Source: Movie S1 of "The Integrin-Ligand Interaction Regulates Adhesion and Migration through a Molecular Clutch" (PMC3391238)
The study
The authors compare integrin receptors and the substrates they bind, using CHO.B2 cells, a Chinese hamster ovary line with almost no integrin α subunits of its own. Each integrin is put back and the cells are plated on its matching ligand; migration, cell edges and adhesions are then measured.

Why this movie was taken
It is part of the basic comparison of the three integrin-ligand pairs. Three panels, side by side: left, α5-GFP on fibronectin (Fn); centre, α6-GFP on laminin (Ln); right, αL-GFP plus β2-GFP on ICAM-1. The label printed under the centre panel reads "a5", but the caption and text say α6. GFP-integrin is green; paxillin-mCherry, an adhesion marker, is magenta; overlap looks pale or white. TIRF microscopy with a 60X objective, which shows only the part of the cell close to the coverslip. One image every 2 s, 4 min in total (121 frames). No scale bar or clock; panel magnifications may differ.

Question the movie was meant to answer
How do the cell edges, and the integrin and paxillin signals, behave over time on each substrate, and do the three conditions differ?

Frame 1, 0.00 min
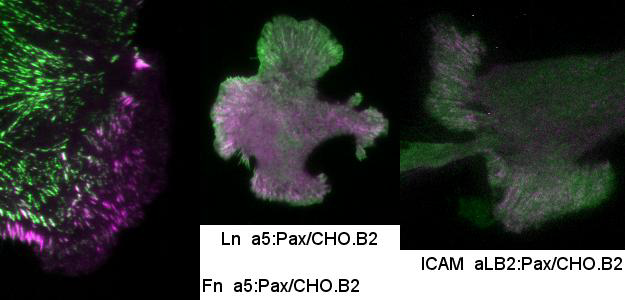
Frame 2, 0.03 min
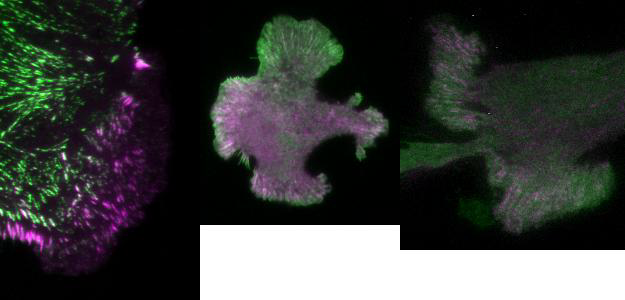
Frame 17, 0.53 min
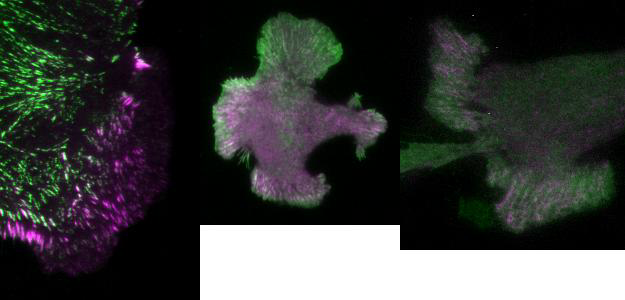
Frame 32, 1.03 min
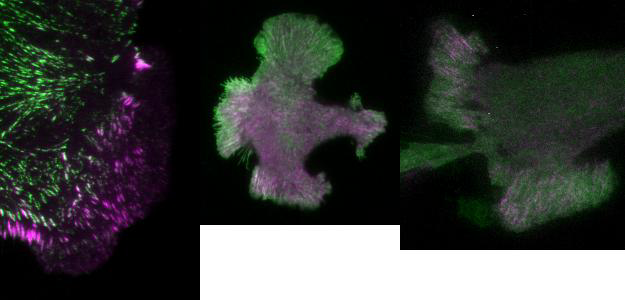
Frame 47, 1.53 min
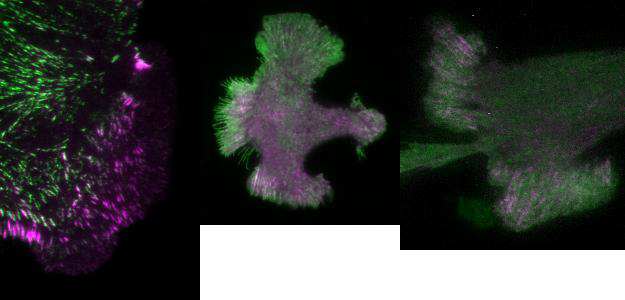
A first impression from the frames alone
ΑLβ2 and paxillin streaks travel rearward together under an almost still edge. Seen: oblique streaks carrying both markers slide from the free margin toward the cell body throughout, with fresh streaks replacing them near the margin and little net edge movement. Known: retrograde actin flow can drag weakly anchored integrin complexes. Inference: αLβ2 is connected to moving actin but slips on ICAM-1, so assembly at the edge is spent on flow. Integrin and adaptor moving together would place the slip at the ligand side rather than between integrin and actin. Moving membrane folds would brighten both markers in TIRF in the same way, so this is not settled.

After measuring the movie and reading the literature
Adhesion streaks slide backward while cell edges pause
In the one cell filmed on ICAM-1, the receptor αLβ2 and its partner paxillin stream together away from a nearly still cell edge, a real effect that the source paper already reports, measures and puts down to a weakened link to the substrate.

Untested first: this movie has no actin, membrane or single-molecule channel and no integrin-activation arm, so it cannot by itself say what drives the motion or where the slip lies. The ICAM-1 panel is one cell.

When a cell builds actin at its edge, the network tends to slide toward the cell body, and firm adhesions resist it. Does αLβ2, placed in CHO cells on ICAM-1, hold on or slide?

The pattern slides. Inward flow above 5 px/min appears in both channels in 65 of 93 upper-lobe and 89 of 92 lower-lobe windows, the two channels pointing the same way. Regional speeds are 15-17 px/min, while margins drift -2.4 to +1.1 px/min; the body of the same panel is under 1 px/min. The two lobes flow in different directions, so stage drift is excluded. The measure recovers planted motion.

Some results cut the other way. Twenty-seven upper-lobe windows are slow, one edge stretch advances about 9 px, and 40-64% of the fine texture is static, so streaks move within persistent tracks. Part of the laminin cell also moves, at about 6 px/min.

The reader inferred slip on the ligand side. Co-movement fits, and the paper supports it: Mn2+ cuts the flux about threefold, recovery after bleaching is fast and adhesion is weak. But the authors leave affinity, avidity and actin linkage open and presume treadmilling. Membrane folds are less likely, because unshared parts of each channel also move, but they are not excluded.

Are the two speeds truly equal? They agree within about 3% by region, with a slight red excess in some lower-lobe windows. Simulated compression narrows a 43% gap to roughly 10-20% without erasing it, so a gap as large as Figure 4D's is unlikely in this cell. Bleed-through is untested, and Figure 5A already shows near-equal controls.

The paper states the finding in its abstract, including flux under stationary protrusions in the Results. Figure 2 plots kymographs of what seems to be this cell, and Figure 4C maps a lobe resembling the lower one (inference). All main figures and S1-S5 were opened. Later work on LFA-1 and sliding β3 mutants follows related logic.

Verdict: real in this cell, and the source paper's own main result. Nothing of substance is left as new.

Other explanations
1. Moving membrane folds or ventral waves brightening both dyes. For: correlation 0.64-0.78, no membrane dye. Against: the part of each channel not predicted by the other also moves (12.1-16.0 px/min), though weaker in some thirds (6-8) and partly open to noise or codec residue; Mn2+ effect is only indirect. About 12%. 2. Treadmilling of complexes with little net molecular transport. For: αLβ2 FRAP half-time about 4 s, static tracks, and the authors' own presumption. Against: continuous kymograph lines, weak evidence. Compatible with weak grip; not separable here. 3. Slip between integrin and paxillin too. For: Fig 4D and a slight red excess in the lower lobe, 17 versus 5 windows. Against: Fig 5A controls near equal, regional speeds equal within about 3%. 4. Drift or codec artefact as the cause of motion: excluded by the still body and differing lobe directions. Bleed-through or compression could still inflate the likeness of the channels; no single-label control exists.

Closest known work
Nearest: PMC3391238 (opened), the source: same construct, substrate and observation, same slip reasoning, plus Mn2+. Nothing of substance is left as new. PMC5725580 (opened at passages): T cells; ICAM-1 slows actin flow and LFA-1 aligns with it; cites LFA-1 moving inward slower than actin at the synapse; there Mn2+ raised actin flow, opposite in sign to the integrin flux result here, though a different quantity and cell. PMC8007706 (opened at passages): mutant β3 integrin adhesions slide inward with actin and an ectodomain-activating mutation rescues them; same logic, different integrin. PMC9719539 (opened at passages): α4β1 with fast actin flow and low force; actin, not integrin, measured. PMC5778112 (not opened, abstract only): integrin engagement slows T-cell actin flow.

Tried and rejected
Drift, saturation, bleaching and frame-order artefacts do not explain the motion. Same-frame green-red offsets are 0.2 px or less per axis in the ICAM-1 lobes, with no consistent lag along flow. Compression simulated: it can create correlation and narrow speed gaps but not erase a 43% one (the true codec is not known). HL60 movie uninformative. Speeds in µm/min not calculated: no scale in the panel. Actin, membrane, single-molecule and single-label tests cannot be run on this material.

